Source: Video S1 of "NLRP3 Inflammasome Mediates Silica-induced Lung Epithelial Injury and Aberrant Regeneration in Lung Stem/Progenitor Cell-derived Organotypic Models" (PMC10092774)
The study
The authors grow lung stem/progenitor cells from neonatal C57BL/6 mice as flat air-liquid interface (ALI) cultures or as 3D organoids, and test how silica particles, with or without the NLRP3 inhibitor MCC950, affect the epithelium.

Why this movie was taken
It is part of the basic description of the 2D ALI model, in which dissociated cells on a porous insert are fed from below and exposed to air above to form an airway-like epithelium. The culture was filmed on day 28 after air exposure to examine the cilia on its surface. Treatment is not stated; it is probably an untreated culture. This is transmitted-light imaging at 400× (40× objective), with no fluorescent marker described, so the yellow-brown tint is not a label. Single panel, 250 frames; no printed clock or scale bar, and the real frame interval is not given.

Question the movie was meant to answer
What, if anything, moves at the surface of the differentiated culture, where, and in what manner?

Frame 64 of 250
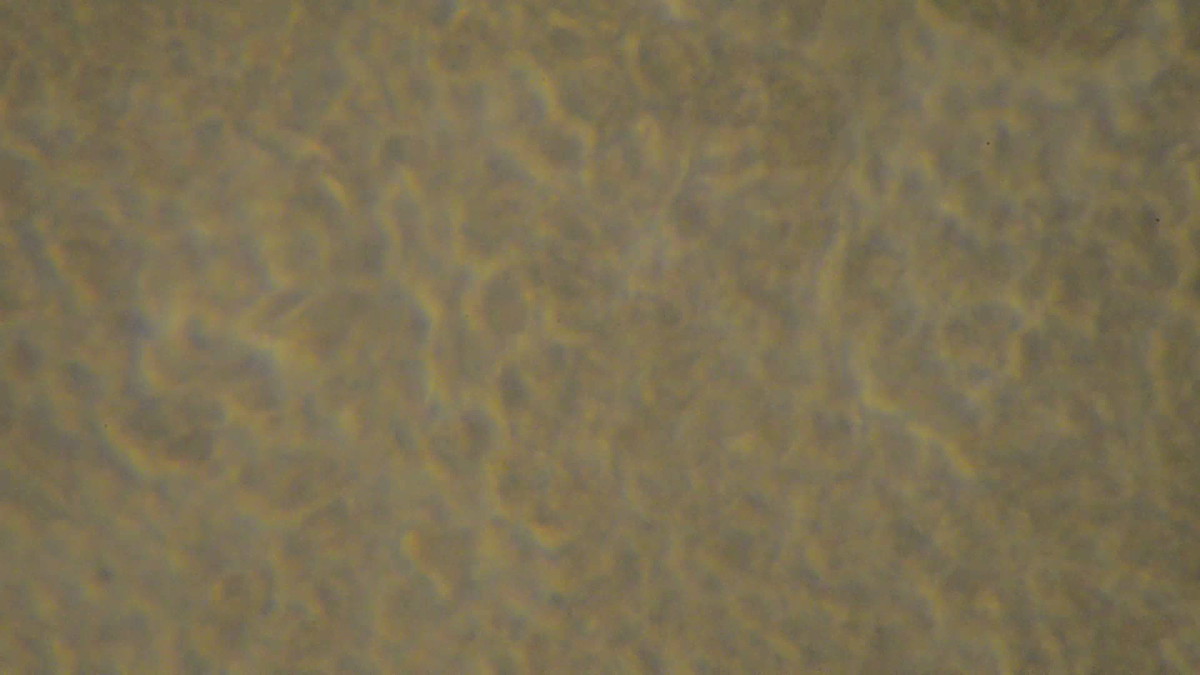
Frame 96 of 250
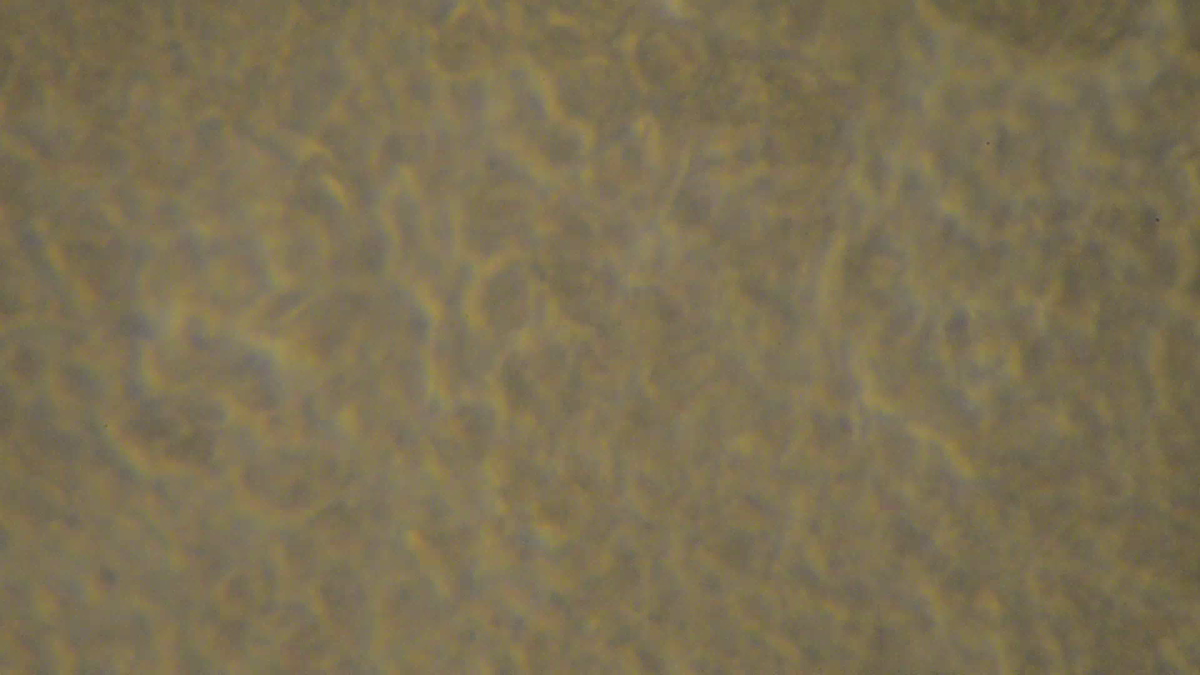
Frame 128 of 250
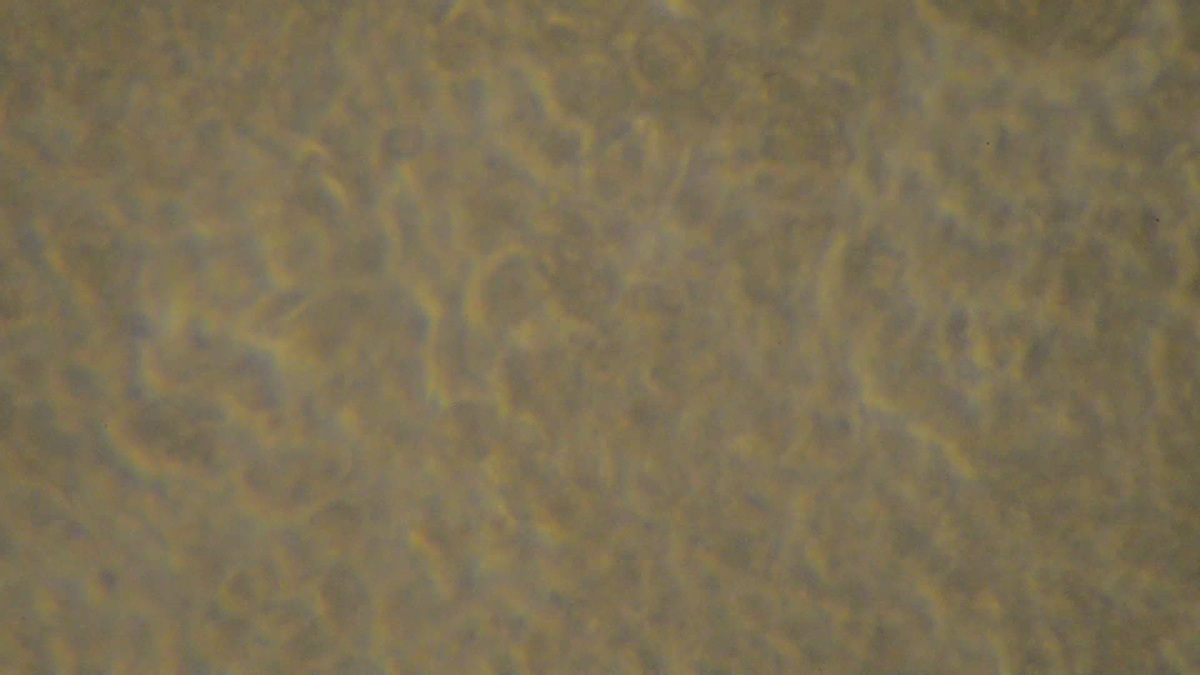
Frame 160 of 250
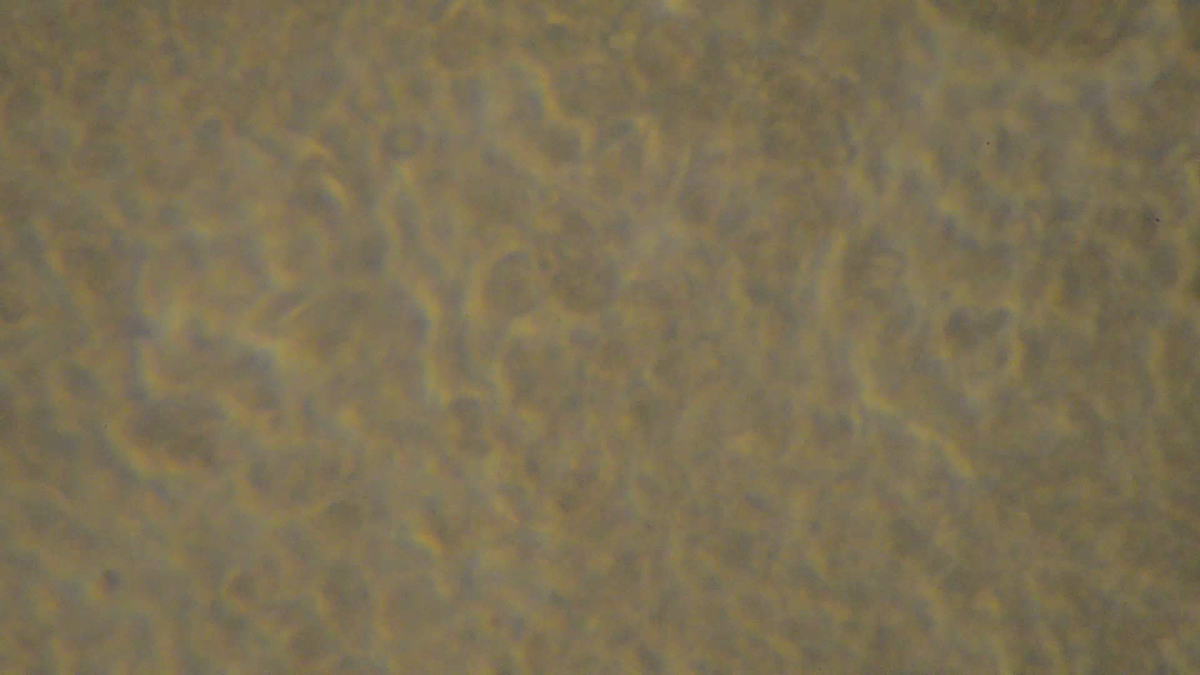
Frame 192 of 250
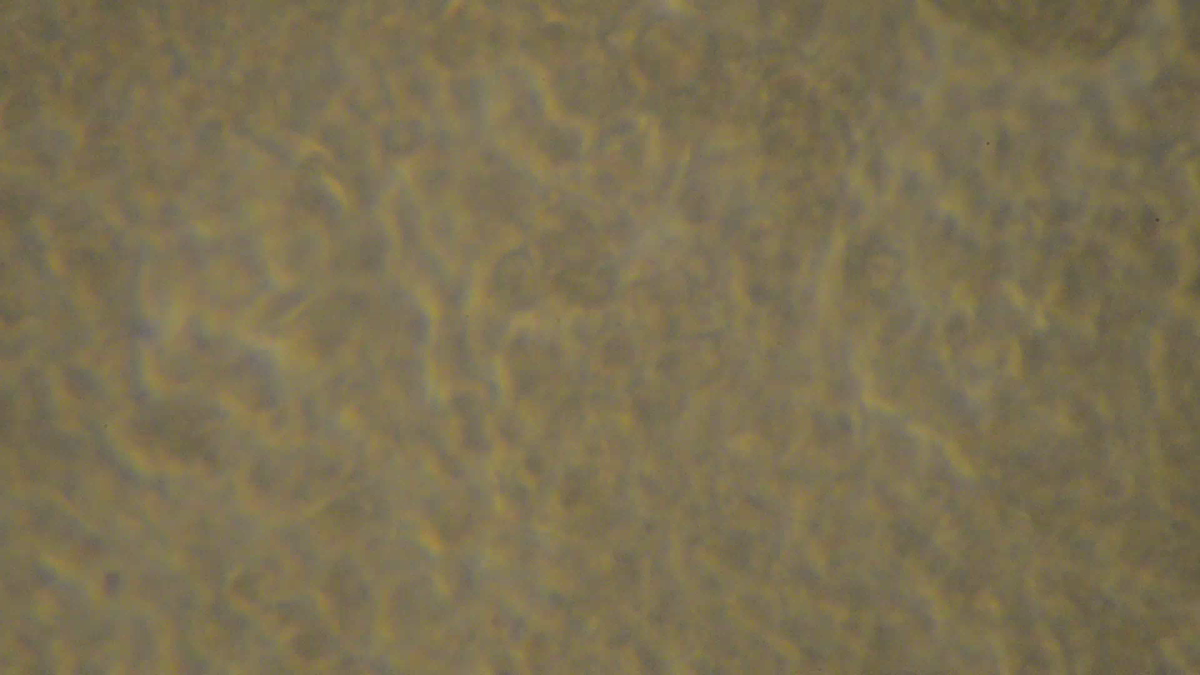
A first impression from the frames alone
The vortex returns to almost the same picture each turn but changes form within a turn, which suggests a cohesive, tilted or tumbling body rather than stirred fluid. Seen: the dark two-lobed profile of frame 43 returns near frame 157, the open rim of frame 50 returns near frame 164, and the streaks of frame 128 return near frame 242, each about 114 frames later. Inference: loose mucus in a shearing vortex should wind up and lose its pattern, so the faithful return favours material that holds together, such as a mucus plug, a shed cell or a small cell cluster. Flat rotation of a fixed pattern would keep one form and only change its angle. Here streaks, dark lobes and an open ring replace one another, so the spin axis may be tilted and different faces may pass through focus. An alternative is a flat body turning over fixed relief that refracts differently at each angle. The notes describe the turning but do not separate a fluid swirl from a spinning object.

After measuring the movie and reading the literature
A small patch of airway surface spins intact
In one film of a lab-grown mouse airway surface, one small spot turns almost twice and shows the same picture again after each turn, so its material holds together as it spins; the film does not show that it tumbles or what it is made of.

One spot in this film turns, and its picture comes back. The claim rests on one patch, in one of three movies, over about 1.9 turns. What could not be tested should come first: nothing here identifies the material, its driver or its depth. The test for tumbling was run and came out mostly against it.

What is seen. The pattern inside the patch loses all likeness by half a turn and regains a correlation of 0.84 after 115 frames; pairs a turn apart are near copies. Moving mucus elsewhere in the field does not return, so the film is not looped. Neither of the two other videos shows a comparable return (best 0.38 and 0.41), though turns longer than the film would be missed.

Does it hold together? Six rings from centre to 50 px return at 114-116 frames. Synthetic discs with 5% and 10% shear gave ring periods running from 113 to 117 and 111 to 120, rising outward; the real patch shows no such rise. Frame-by-frame lags scatter by about five frames, so the limit is about 5% per turn, no tighter. Strongly stirred fluid is therefore disfavoured. A separate body is not thereby shown: in human cultures, circular ciliary domains turn mucus at constant angular velocity.

Does it tumble? Frames within a turn do not superimpose by rotation and shift, as the first reader saw. A plain flat rotor learned on turn one predicts only 0.36 of turn two. But a flat rotor seen over fixed relief with one-sided shading predicts 0.62, close to the 0.68 given by direct replay. Synthetic bodies tilted by 45 and 70 degrees leave a much wider gap (0.67 and 0.58 of 0.88); one tilted by 20 degrees leaves none. So strong tumbling is unlikely, slight tilt is undecided, and the change of form mostly has an optical explanation. Fixed streaks do lie under the patch.

The paper calls the video beating cilia and speaks of mucus globules moved across the surface; the text passages, supplement and figures 1, 3, 4 and S1-S3 show no spinning. One scanning image, from an MCC950 sample, shows a whorled ciliary tuft. That a similar tuft or small circular domain drives this patch is inference.

The result is a small mouse example of known rigid-like ciliary swirling, not evidence for a tumbling object. A focus stack, tracer beads and stains for mucin, nuclei and cilia would decide what remains.

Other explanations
(1) Tilted or tumbling body, about 25%, mostly slight tilt. Came out mostly against strong tumbling: with shading plus relief, synthetic tumblers at 45 and 70 degrees reach only 0.67 and 0.58 against replay 0.88, while the real patch reaches 0.62 of 0.68. But a 20-degree tilt is fitted fully (0.88 of 0.88), so this test cannot detect slight tilt; one synthetic texture and shape per tilt only. FOR: a plain flat rotor fails (0.36-0.38), shading alone reaches 0.51-0.53, relief alone 0.51; adding second and third harmonics gives 0.67 and 0.73. (2) Flat body, uneven speed: 0.42-0.44 alone, 0.54-0.56 with shading, 0.60 with everything, i.e. no gain over even speed; insufficient alone. (3) Sheared fluid vortex: under 10%; a 10% shear would spread ring periods to 111-120. (4) Rigidly turning mucus with no separate body: not distinguishable from a discrete object here; included in the best explanation. (5) Aliased ciliary beating or standing waving: about 5%; a dark arm travels round the patch in both turns. (6) Loop, splice or codec: excluded.

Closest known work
PMC5799192 (passages opened): human bronchial cultures; circular ciliary domains from about 10 um to the 6 mm dish; mucus patches turn at constant angular velocity, like a rigid body; dead cells and fragments embedded in mucus. Same: local solid-like turning. Different: human, larger mucus patches and beads; passages read do not test return of a small patch's own texture. PMC7242329 (passages opened): cilia reorientation and a model giving mucus swirls; same proposed cause, no single clump. PMC4975472 (not opened, abstract only): model of whole-culture swirling. What is left as new: one small mouse example. Six searches in total found no closer case.

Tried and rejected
Free per-frame angle fit fell into a back-and-forth solution and was discarded; the forward-only version was stepwise and gave no trusted speed profile. Dark-arm slopes (2.5 and 3.7 degrees per frame, implying 142 and 97 frames) disagree with each other and with the 115-frame period; angles were mis-picked and cover only part of a turn, so they are not used. Mirror matching gave no consistent gain over rotation. A second moving spot at (405,145) did not return. Winding in Videos 2 and 3 was not measured. My earlier shear limit of 6 degrees per turn was too tight and is replaced by about 18 degrees after the synthetic control. My earlier 'few cells wide' is dropped: no scale bar.

